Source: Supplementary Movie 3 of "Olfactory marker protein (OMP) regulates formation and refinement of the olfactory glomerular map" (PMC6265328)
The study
The authors image the olfactory bulb of living, anaesthetised mice in which one or both copies of OMP are replaced by synaptopHluorin (spH), a fluorescent reporter of synaptic activity, and ask how odour responses and sensory axons are organised within glomeruli.

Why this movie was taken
It shows responses to fresh air and to different odorants from the panel in one optical plane of an example glomerulus, apparently from an OMP–/– mouse (both copies replaced). Two-photon imaging through a cranial window; spH is in the axons of all olfactory sensory neurons. The single grey panel is dF/F, the fluorescence change relative to the pre-odour baseline, not raw fluorescence. There are 13 frames; they probably step through stimuli, one image each, rather than run continuously in time, but this is not stated. In general each odour lasted 20 s, with 20 s of fresh air before and after. The first and last frames carry no stimulus labels, clock, scale bar or grey-level scale.

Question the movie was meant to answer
Where in this plane does the fluorescence change with each stimulus, and does the spatial pattern depend on the stimulus?

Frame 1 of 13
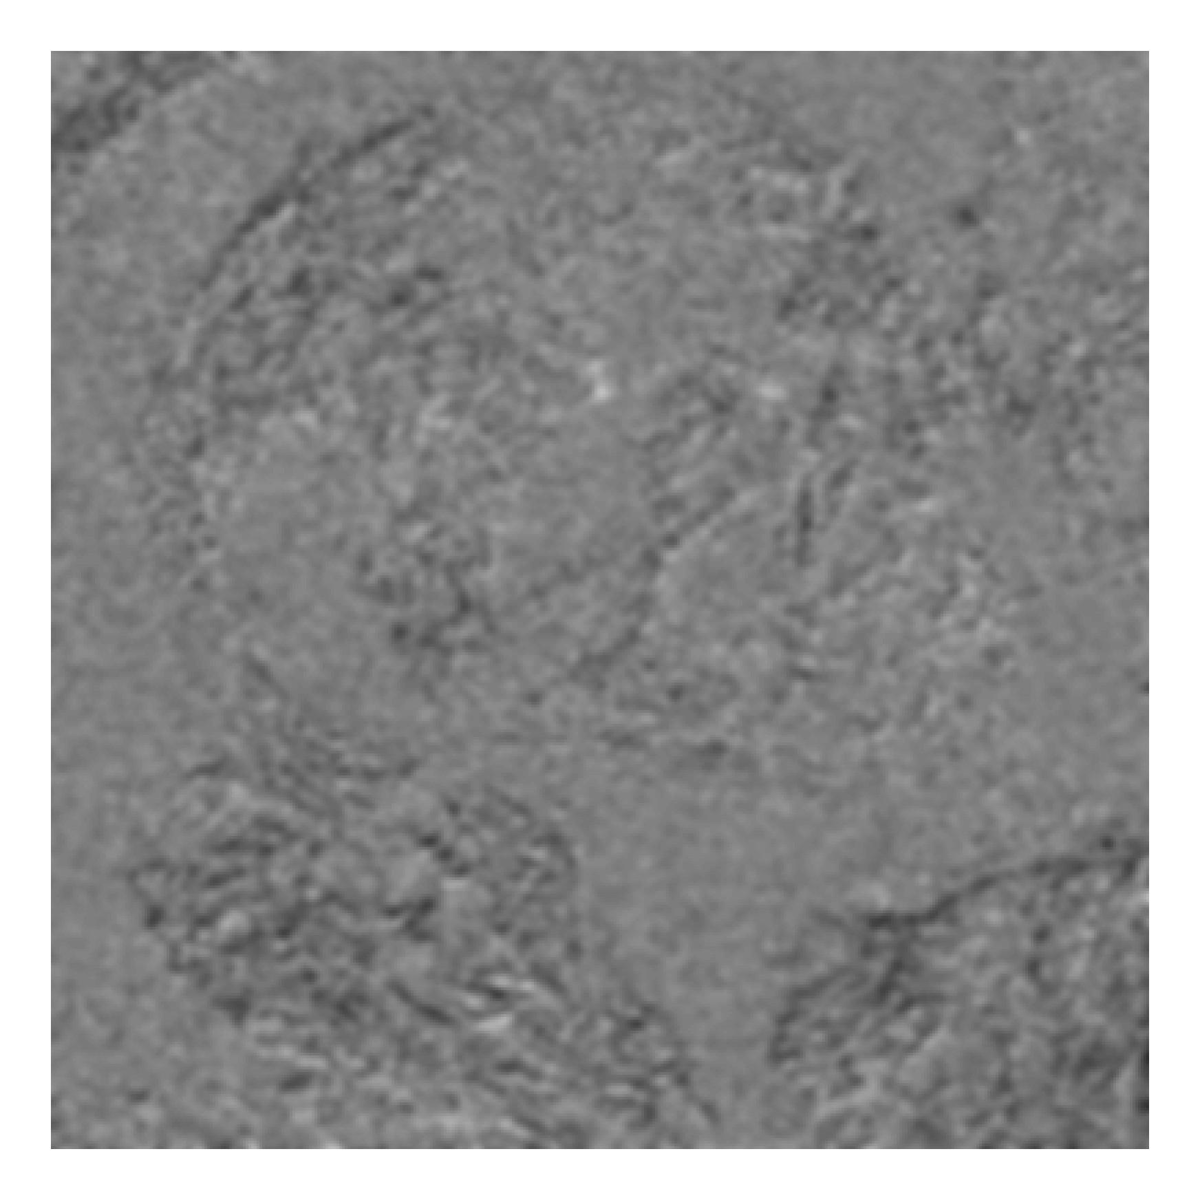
Olfactory sensory axons fill the rounded glomerulus in the middle of this plane, where they release glutamate onto the dendrites of mitral, tufted and periglomerular cells. Normally, neurons expressing the same odorant receptor converge on one glomerulus, so its axons should share odour tuning. SynaptopHluorin sits inside their synaptic vesicles, dim in the acidic lumen; when odour-driven calcium entry makes vesicles fuse, it meets neutral extracellular fluid and brightens. The dF/F signal therefore reports net vesicle exocytosis against re-uptake and re-acidification. Here spH appears to replace both OMP copies, so the test is whether axons in one glomerulus still respond together, or whether different odours activate different parts of it.

For now the terminals show no clear evoked release: the glomerulus stays close to baseline, without a coherent bright domain. Its axon-rich neuropil, and that of neighbouring glomeruli, is visible mainly as fine mottling and dark, curved margins, with paired light and dark edges that suggest slight tissue movement rather than vesicle fusion. Two tiny bright spots near the centre could be local release, but are too small and isolated to tell from movement or noise. This is probably the fresh-air condition, though the frame does not label it.

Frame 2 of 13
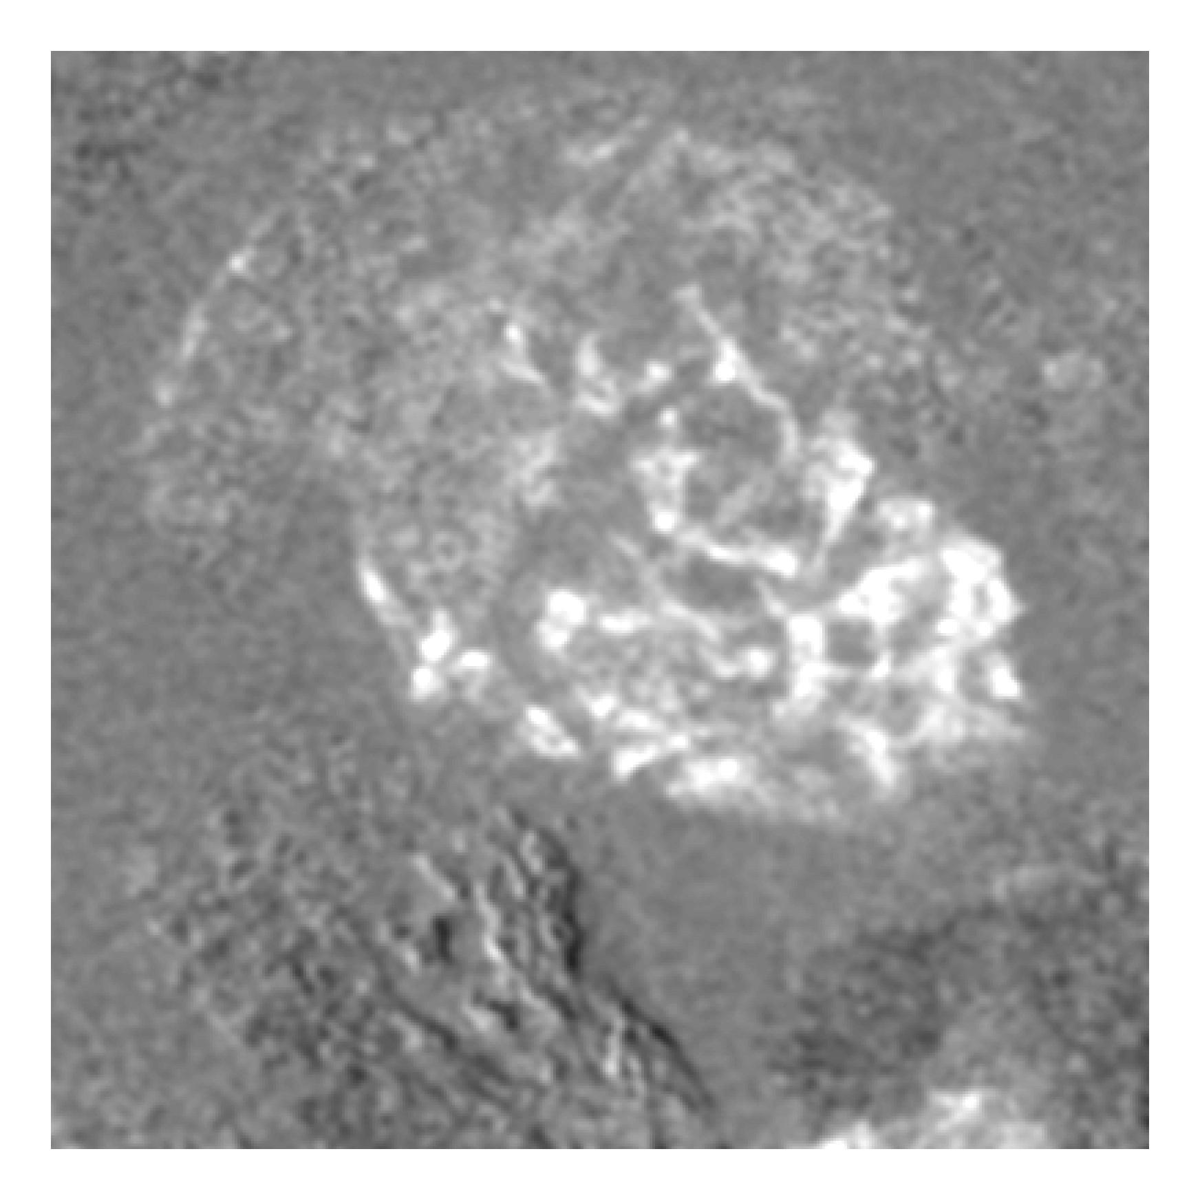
Sensory axons on one side of the glomerulus are now releasing vesicles strongly, presumably to an odour their receptor binds, while most of the rest respond weakly. The spH rise is concentrated in a dense patch at one edge and in branching strands and bouton-like swellings reaching into the centre, much as expected if individual axon branches and their terminals are active. The dark gaps between them are probably dendrites or other processes without spH, or quiet axons. Across the opposite side the increase is only faint and granular, apart from a few bright strands along the border.

Shared tuning alone would predict a more even response, so this glomerulus may hold axons carrying different receptors. Uneven release among like axons, through presynaptic inhibition or different vesicle pools, could also explain it, as could two abutting glomeruli. An odour that activates the weak side would favour mixed tuning. Part of a neighbouring glomerulus also brightens, while another shows mainly paired light and dark edges, more consistent with movement.

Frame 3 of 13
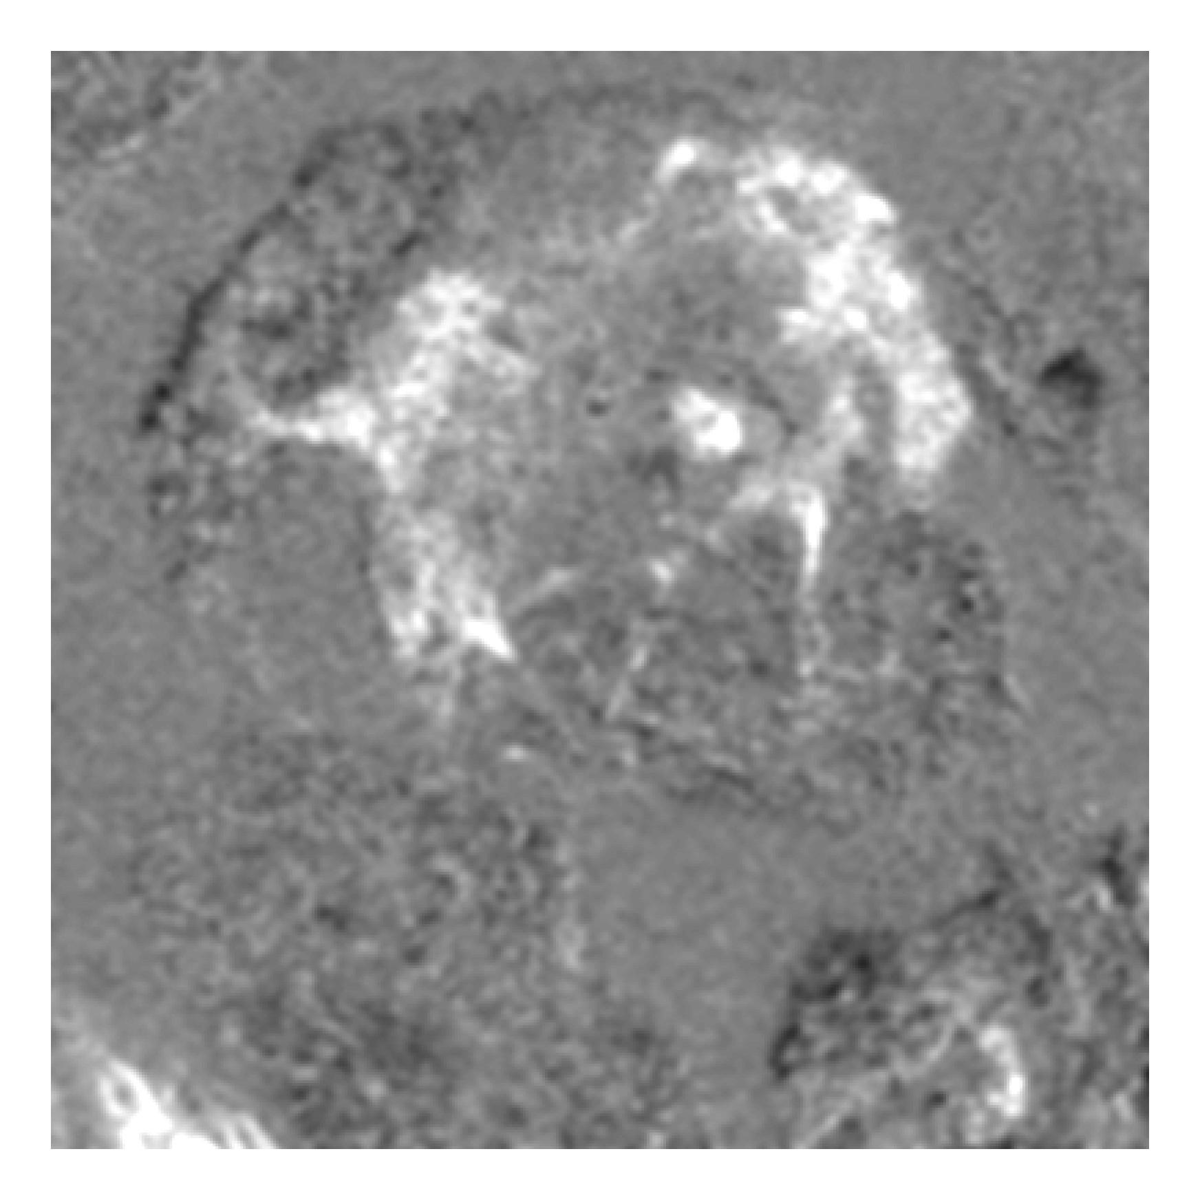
A different set of sensory axons is now releasing vesicles, while those that dominated before are nearly silent. Strong spH rises fill a patch along the border that was only faintly granular, a band on the far side of the glomerulus, and a compact cluster near the centre. The previously bright edge has fallen to baseline mottling, crossed by a few thin strands.

If this is a second odour, the reversal is the result that favours mixed tuning: weak release or a small vesicle pool cannot explain terminals that respond strongly now, and depletion of the first group would not switch on the second. Stimulus-dependent presynaptic inhibition remains possible. Two simply abutting glomeruli fit less well, because the active domains are separate and some reach among the earlier ones, though they may join outside this plane.

Axons in a separate patch at the edge of the field, possibly another glomerulus, release strongly too, having been silent before. A nearer neighbouring glomerulus responds only in part. One outer margin darkens below baseline, mostly through movement, while a small neighbouring tuft just outside the border patch dims as a whole, perhaps from reduced ongoing release or a focus shift.

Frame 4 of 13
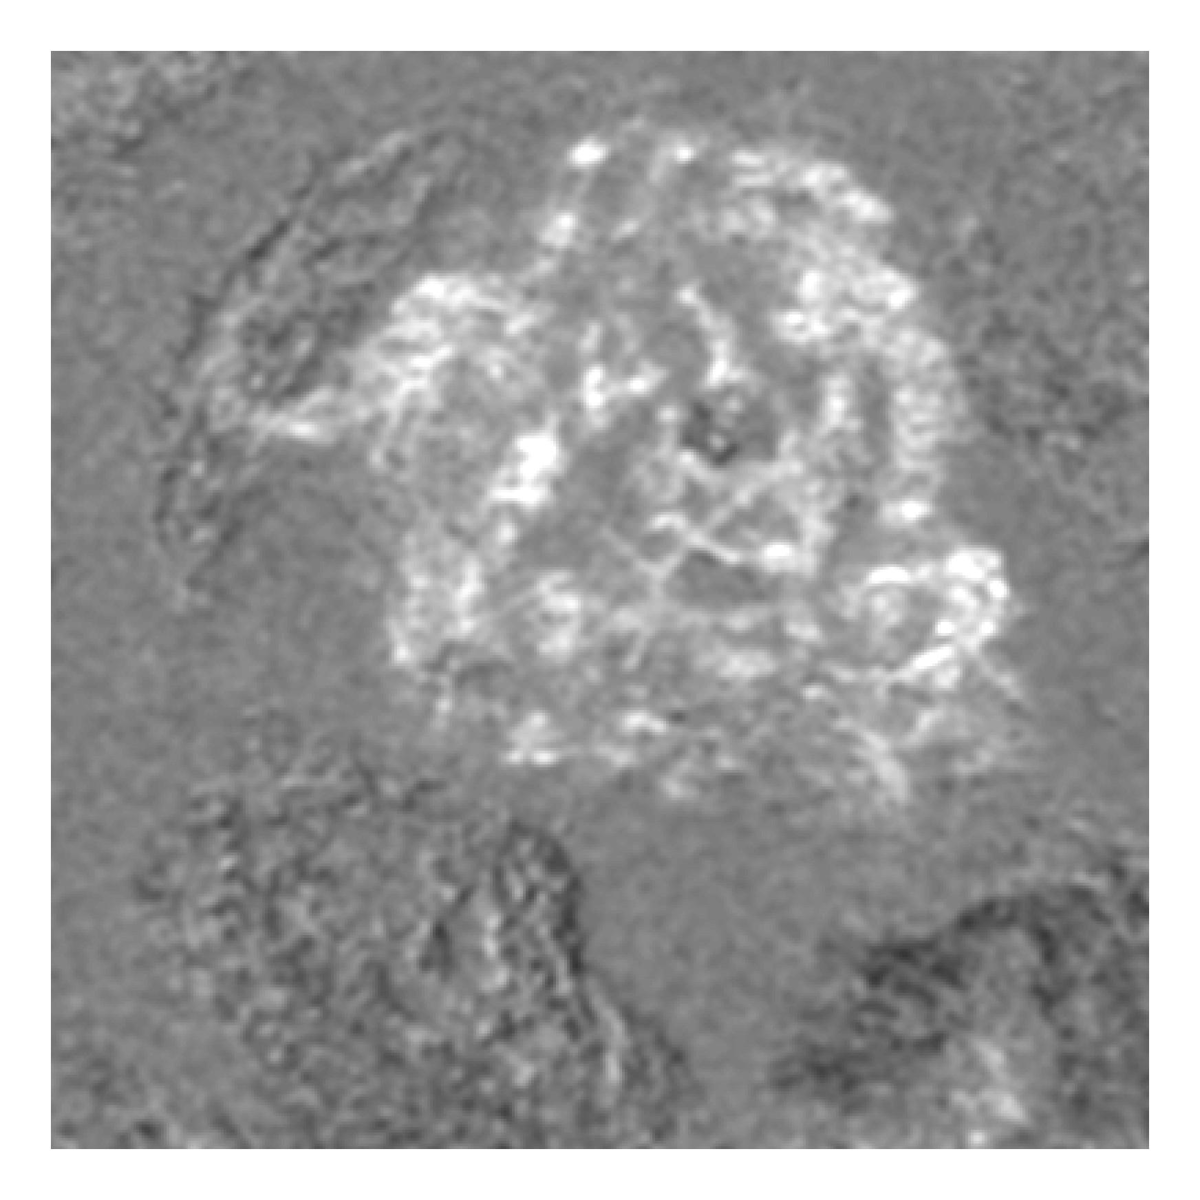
Sensory axons across most of the glomerulus are now releasing vesicles together, probably to an odour that activates several of the axon groups. The border patch and far-side band from the last frame respond again, though less solidly. The side that was nearly silent then now brightens as a dense marginal patch with strands and bouton-like spots, so its terminals were neither exhausted nor damaged. New clusters and strands also appear between these areas.

The compact central cluster does the opposite: among the strongest responders before, it is now at or slightly below baseline while axons around it are active. It therefore separates from the border and band axons it had responded with, suggesting at least three response types, probably three or more receptor identities. Local presynaptic inhibition, or a slight focus shift for so small a cluster, remains possible.

The co-activation also argues against simple all-or-none competition between the domains. The outer crescent and one neighbouring glomerulus show mostly movement-like paired edges, so the broad response is not a bulb-wide rise.

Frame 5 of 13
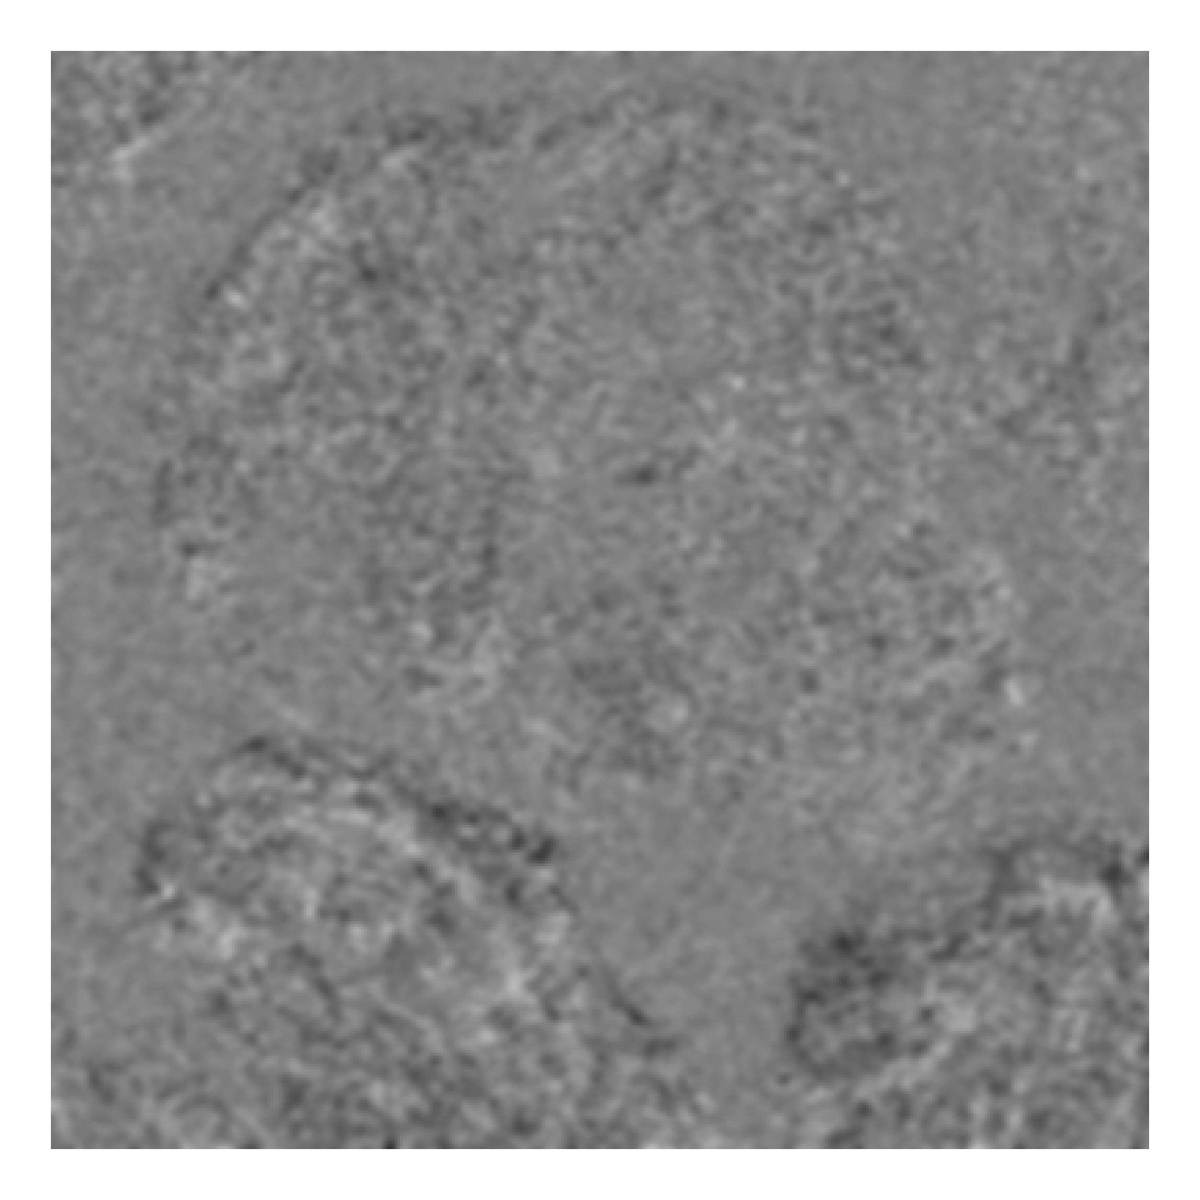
Sensory axons throughout the glomerulus now show no clear evoked release, so this stimulus is probably fresh air or an odour that none of the resident receptors detects at this concentration. The marginal patches, strands and bouton-like clusters of the last frame are all absent, leaving fine mottling at baseline. Because the groups fall silent together, their earlier signals look stimulus-driven rather than like spontaneous local flicker.

If the images were taken in this order, the terminals had probably retrieved and re-acidified their vesicles before this trial's baseline, since continuing recovery should leave a dark imprint of the previous pattern, and none appears. The central cluster is also no longer below baseline, so its earlier dip was not a fixed feature of that spot.

The neighbouring glomeruli show light and dark rims that still look like tissue movement. Such movement does not reproduce the bright domains here, which supports reading those as exocytosis. This frame adds no new evidence on how many receptor types are present.

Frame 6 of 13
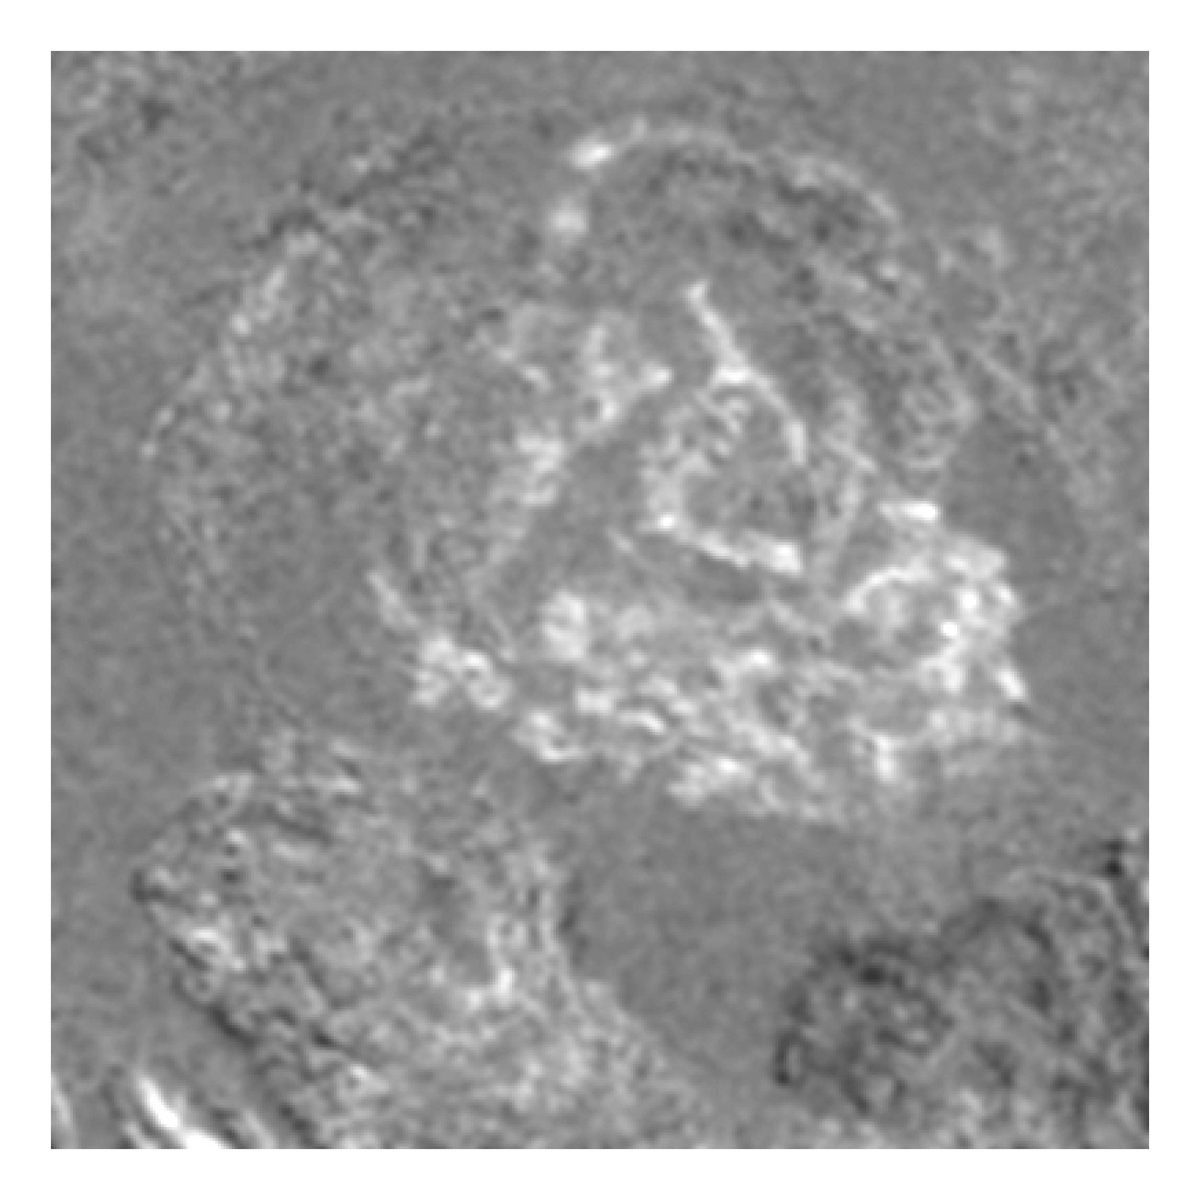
Sensory axons on one side of the glomerulus are again releasing vesicles strongly, probably because a new odour has bound their receptor. From a baseline with no clear response, spH rises in a dense marginal patch and a continuous band beside it, made of bouton-like spots and short strands. Branched processes in the centre also brighten, one partly encircling a quiet core, and a thin arc of axons follows the far border around neuropil that stays at or slightly below baseline.

The opposite side shows only weak mottling and a faint rim. This layout appears closest to the first odour response, so the same axon group may be recruited again, by a repeat or by another odour its receptor detects. Recruitment after silence would favour a stable group of like-tuned axons over random variation in release, though a fixed difference in release strength could also produce it.

The cluster site near the centre carries only fine curled strands, no brighter than the axons around it, and the patch at the field's edge brightens modestly, in streaks. One neighbouring glomerulus brightens partly; the other shows mainly movement-like edges.

